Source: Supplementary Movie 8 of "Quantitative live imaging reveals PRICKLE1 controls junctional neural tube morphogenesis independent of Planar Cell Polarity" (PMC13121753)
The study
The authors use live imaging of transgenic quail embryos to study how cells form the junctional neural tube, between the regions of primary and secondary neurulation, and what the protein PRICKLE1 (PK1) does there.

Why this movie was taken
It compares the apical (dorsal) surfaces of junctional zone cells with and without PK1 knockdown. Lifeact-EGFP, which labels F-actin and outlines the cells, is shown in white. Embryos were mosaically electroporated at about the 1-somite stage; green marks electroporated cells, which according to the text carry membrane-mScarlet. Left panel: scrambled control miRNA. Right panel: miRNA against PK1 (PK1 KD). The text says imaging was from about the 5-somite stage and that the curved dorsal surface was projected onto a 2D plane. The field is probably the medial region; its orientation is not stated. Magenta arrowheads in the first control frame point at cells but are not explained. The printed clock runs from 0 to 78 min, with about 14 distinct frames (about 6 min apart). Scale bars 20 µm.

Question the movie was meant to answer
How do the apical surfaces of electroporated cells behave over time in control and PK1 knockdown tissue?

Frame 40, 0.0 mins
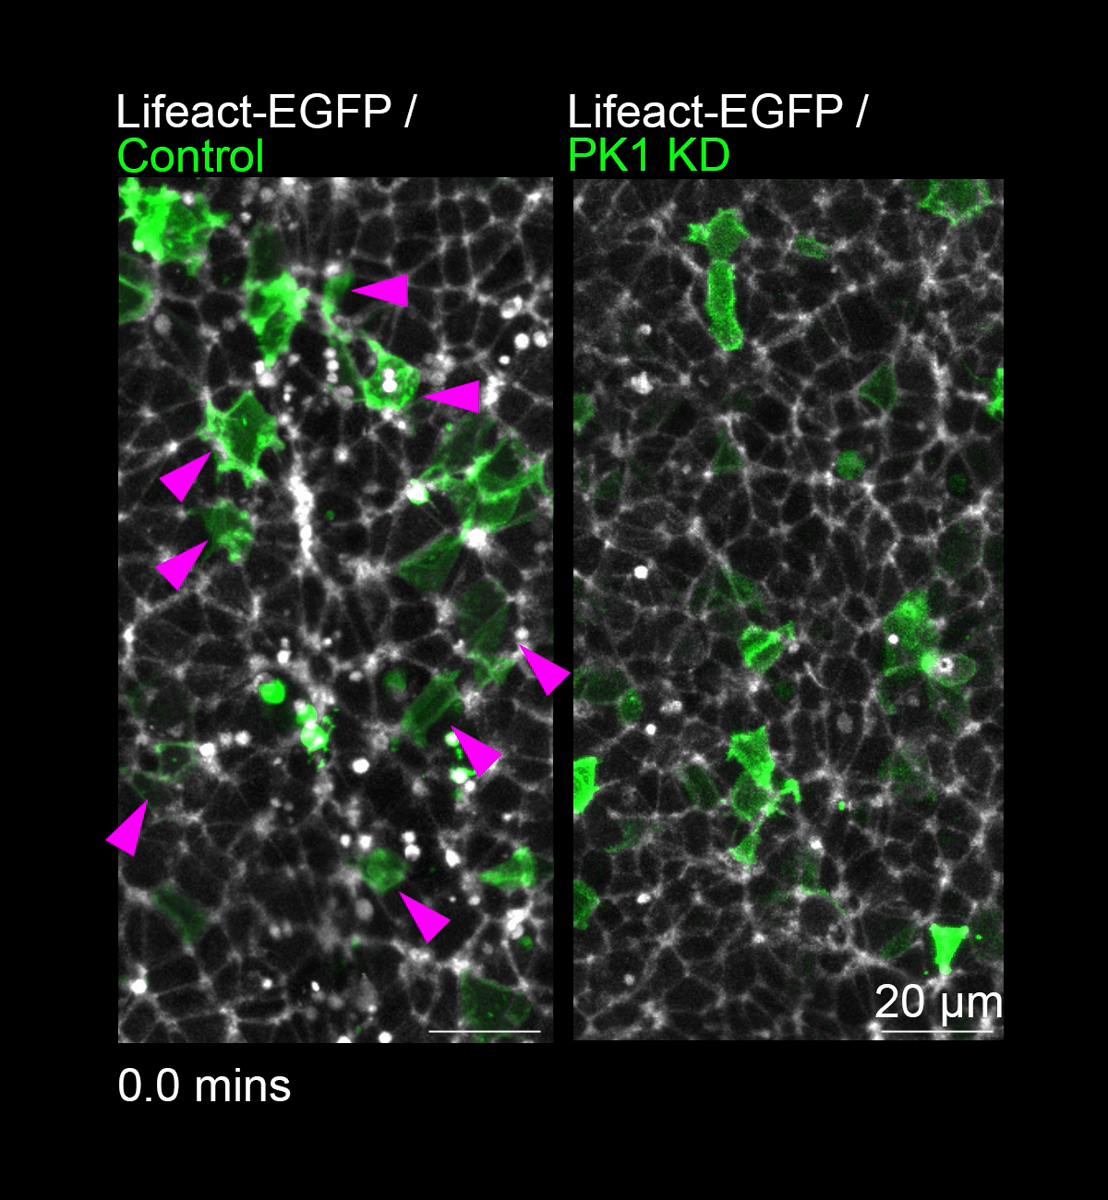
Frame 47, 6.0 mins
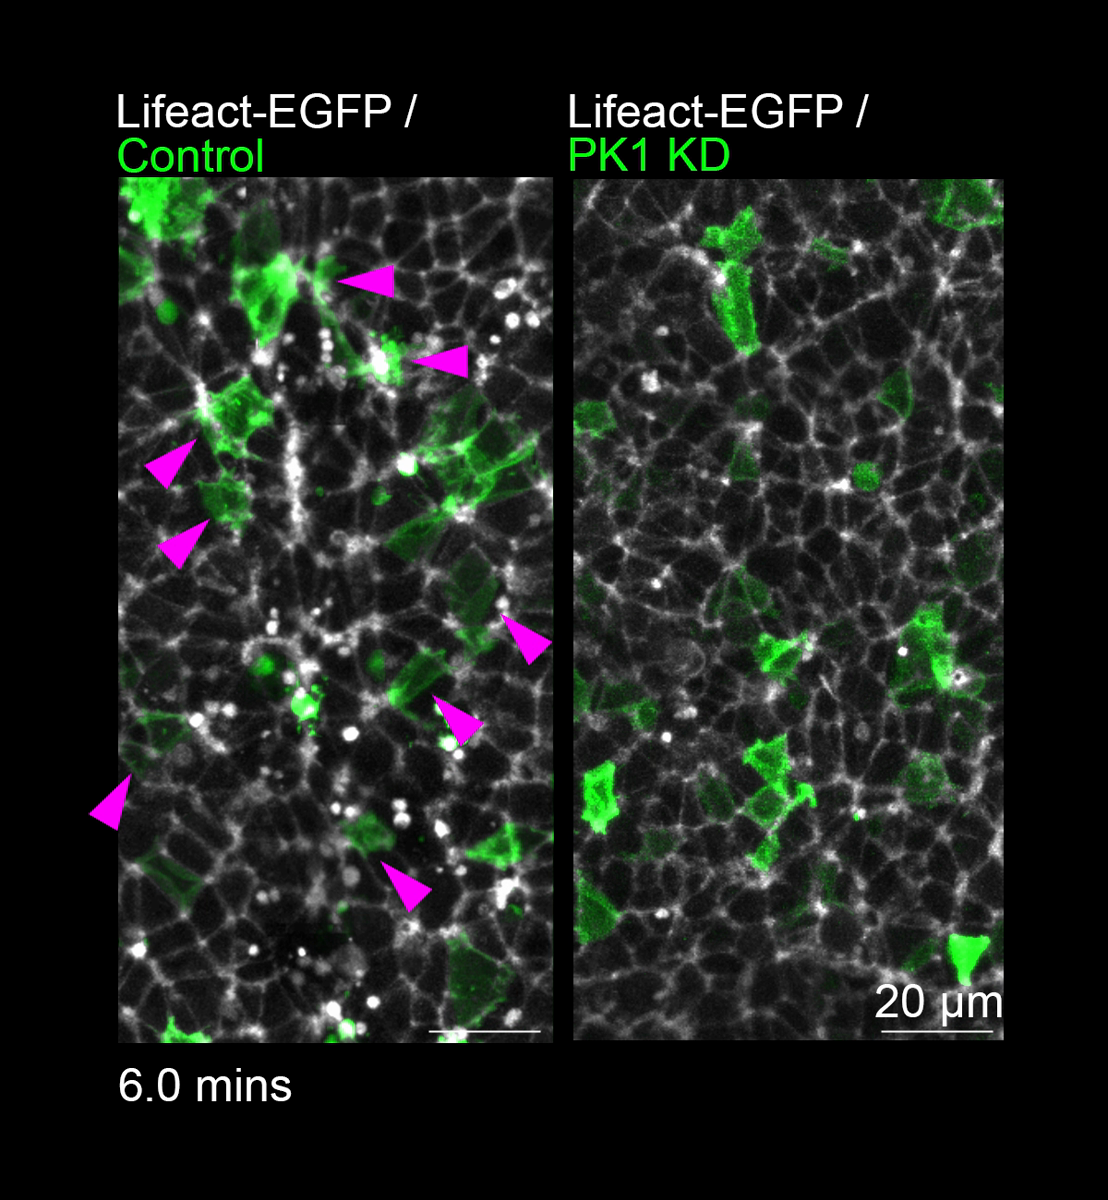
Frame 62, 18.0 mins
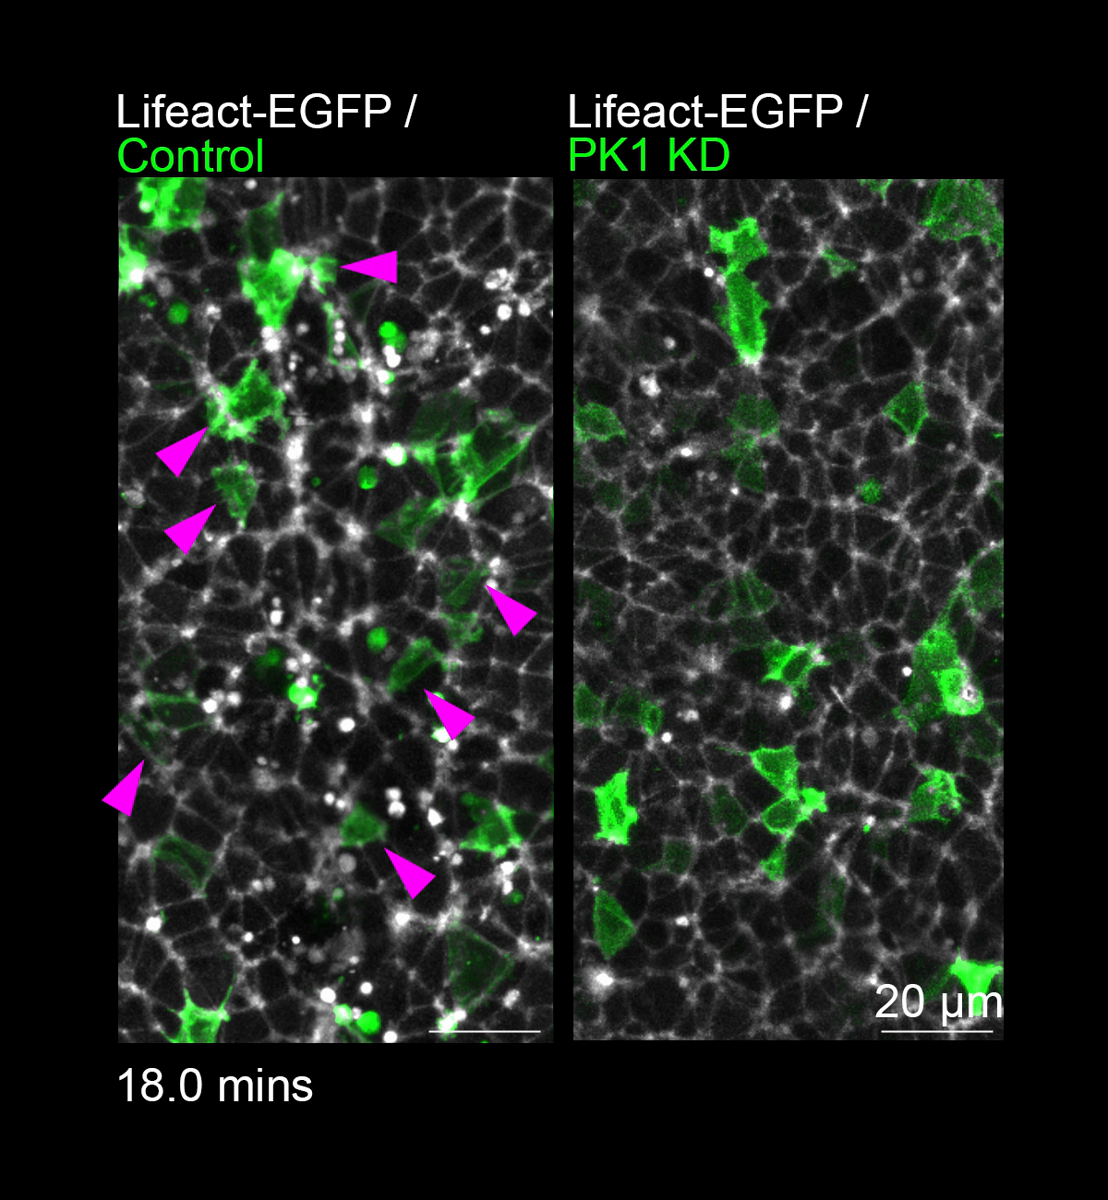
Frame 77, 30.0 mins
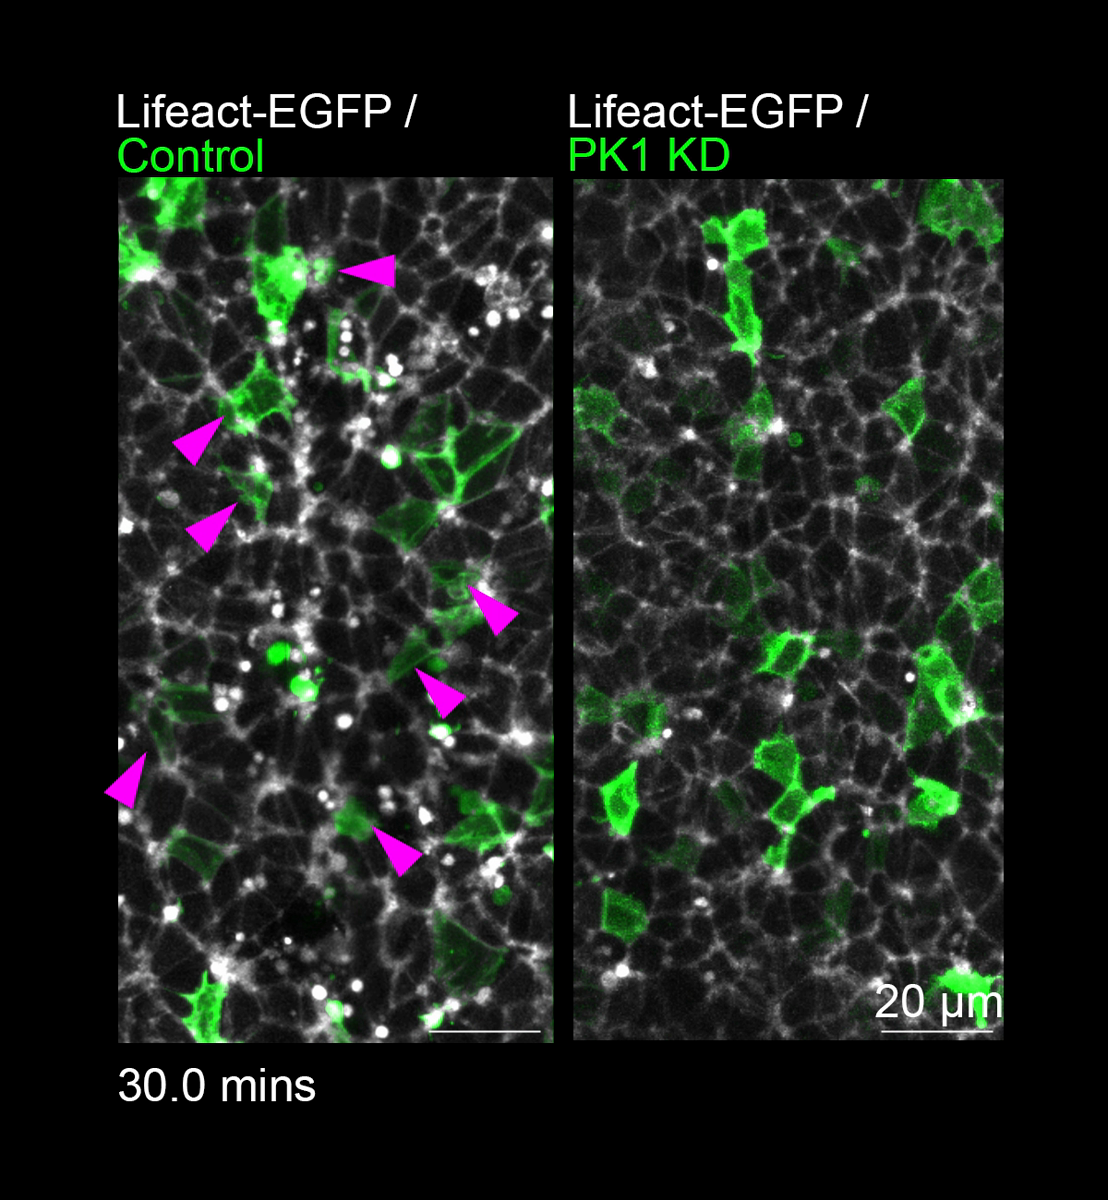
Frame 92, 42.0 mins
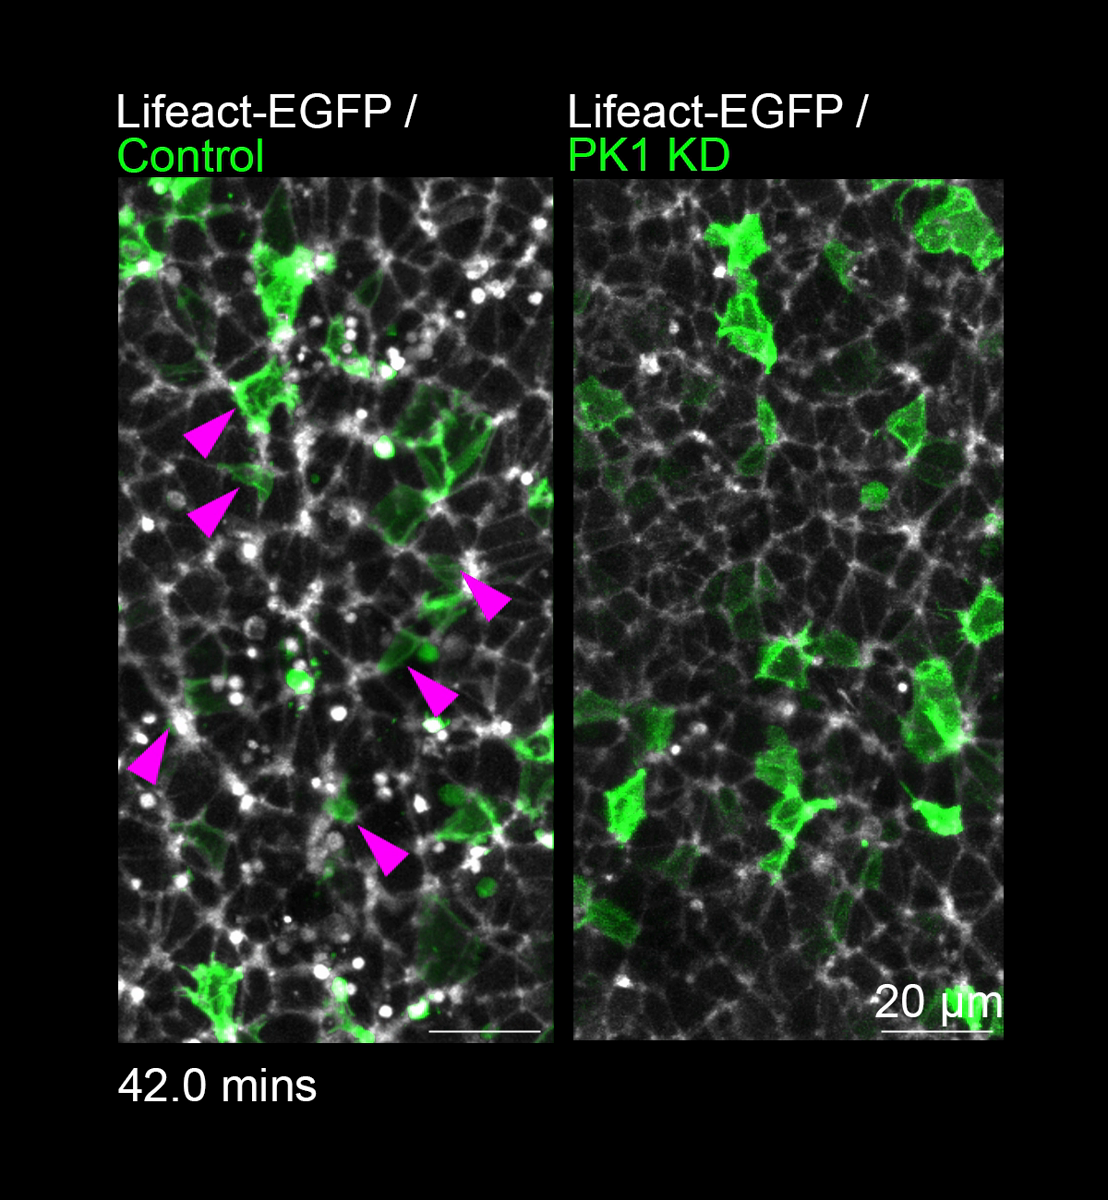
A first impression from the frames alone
Mosaic PK1 loss goes with weak convergence of the whole sheet, including cells without the label. Labelled landmark pairs on either side of the midline approach by more than a third in control (about 52 to 34 µm and 33 to 18 µm, 12-78 min) but only about a tenth in knockdown (57-58 to 51-52 µm), although labelled cells are a minority of the knockdown surface. If the two fields match in stage and position, the deficit exceeds simple loss of shrinkage by the labelled cells alone. Inference: a few cells that fail to constrict may pin a mechanically coupled sheet, or PK1 loss may alter the behaviour of wild-type neighbours, as known planar polarity mosaics can. Weakly labelled knockdown cells or a field mismatch could also explain it.

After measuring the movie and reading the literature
Unlabelled cells also stall in one knockdown field
In one control and one knockdown quail field, the control surface narrowed by about a third in 72 minutes and lost over a quarter of its cells, while the PRICKLE1-knockdown surface narrowed by under a tenth and lost almost none, even in patches with no visible knockdown label; the fields look unmatched, so the cause is untested.

The junctional zone narrows as cells move towards the midline and some medial cells shrink their apical face and sink inwards. Does loss of PRICKLE1 in scattered cells slow only those cells, or the whole sheet? This movie offers one control and one knockdown field. It cannot settle the cause: matched fields, more embryos and cells known to be untreated are all missing.

The observation holds. Across the 14 real time points, the control contracted sideways to 0.62 of its width in 78 min and the knockdown to 0.89. Imposed test strains were recovered. Points followed from 6 to 78 min gave 0.66 and 0.92, with no overlap among 18 rows each. Segments with almost no visible label gave 0.62 in control (230 overlapping) and 0.92 in knockdown (186). Unlabelled ground is therefore included.

I also counted cells in the same moving piece of tissue. Control fell from 147 to 103, knockdown from 208 to 199; over three settings, net loss was 27-30% and 1-5%. Mean area of unlabelled cells hardly changed, so control narrowing goes with cells leaving the surface. At the start 176 of 208 knockdown cells scored unlabelled. Had they left at the control rate, about 24% should have gone, ignoring divisions.

Several measurements count against reading this as an effect on neighbours. The control has a midline seam and debris that the knockdown lacks. Control cells are larger, labelled or not, the reverse of Fig. 6b. The control runs faster than the published medial average would suggest. Labelled knockdown cells double from 32 to 63, so many 'unlabelled' cells probably carried the plasmid. Within the knockdown, local label barely predicts convergence (r = 0.06), and the control shows a weak trend of its own.

The paper reports reduced convergence of electroporated nuclei and neuropore failure. Medial myosin inhibition slows lateral cells, and the authors conclude that medial cells must clear first. Sheet coupling is thus their own model; unlabelled neighbours are not scored in what I read. I viewed Figs 2 and 6, and only legends for the rest. The nearest precedent is mosaic Vangl2 loss in mouse, from 16% of cells, where mutant cells still constrict and only touching neighbours fail.

My reading: a strong contrast in one pair, possibly a mechanical knock-on from failed cell exit (about 0.4), probably inflated by field mismatch and hidden knockdown. Scoring unlabelled cells at matched positions in the three embryos per group would decide.

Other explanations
1. Field, stage or embryo mismatch (about 0.6 as a substantial contributor). For: cell size, seam and debris differ; control narrows about a third in 72 min, faster than the published medial nuclear average suggests (7.5 µm in 3 h; nuclei at all depths, so a loose comparison) or whole-zone narrowing in S1 (roughly 250 to 150 µm in 5 h, by eye). Against: S3, S4 and Fig. 2c,d show slower KD convergence in other embryos, but Fig. 2c is mostly non-significant in the medial bins.
2. Cryptic knockdown (about 0.45 as contributor): cells scored unlabelled carry the miRNA. For: labelled KD cells double, 32 to 63. Against: 136 of 199 cells, and 73-79% of tracked surface points, still read unlabelled at 78 min. A display or exposure change cannot be excluded.
3. Cell-to-cell PCP signalling as in Vangl2 mosaics (about 0.1). Against: the paper finds VANGL2, ROCK1 and F-actin polarity unchanged.
4. General sickness or delay of the KD embryo (about 0.2). The paper selected normally developing embryos; not testable here.
5. Measurement artefact (below 0.05): drift cannot give a gradient, synthetic strains recovered, arrowheads masked. Surface tilt in the projection could bias widths but would not remove cells from the count.

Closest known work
PMC7895924 (Galea 2021; opened, keyword passages) is the nearest outside paper: mosaic Vangl2 loss in mouse, from as few as 16% of cells, stops apical constriction of about five wild-type neighbours each. Same: a minority of cells lacking a PCP protein holds back normal neighbours in the neural plate. Differs: mouse, Vangl2, mutant cells still constrict, cells not touching mutants behave normally, no ingression. PMC13121753 (source; opened): same movie and knockdown; reports convergence deficit of electroporated nuclei and medial-to-lateral coupling; does not separate unlabelled cells. PMC10171865 and PMC9010020 (abstracts only): ratchet-like ingression at the mouse streak; mosaic mutants in Xenopus closure. Four further searches found nothing on non-autonomous PK1 action here. Left as new: only the measurement, in one pair, that label-free patches and the total apical cell count also stall.

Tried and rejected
Distance dependence in KD: field correlation of label with strain 0.06; segment medians run only 0.92 (no label) to 0.97 (much label); the 21 least labelled grid points converge somewhat faster (-1.5% against about -0.9% per step) but far below control. This is weak against a local pinning effect. It does not refute a sheet-wide one, because strain is smoothed over about 8 µm and label-poor ground is scarce. In control, labelled areas also narrowed less than unlabelled ones (r = 0.38), so a within-panel trend is not specific to PK1. Average shrinkage of unlabelled cells as the cause of narrowing: not supported, mean area is nearly flat in both. Counting loss of unlabelled KD cells separately: rejected, because cells change class as label rises. Individual ingressions of unlabelled cells were not tracked by hand. Widths in S1 and S3 were judged by eye only. Segmentation was checked with three marker settings but not against hand outlines.

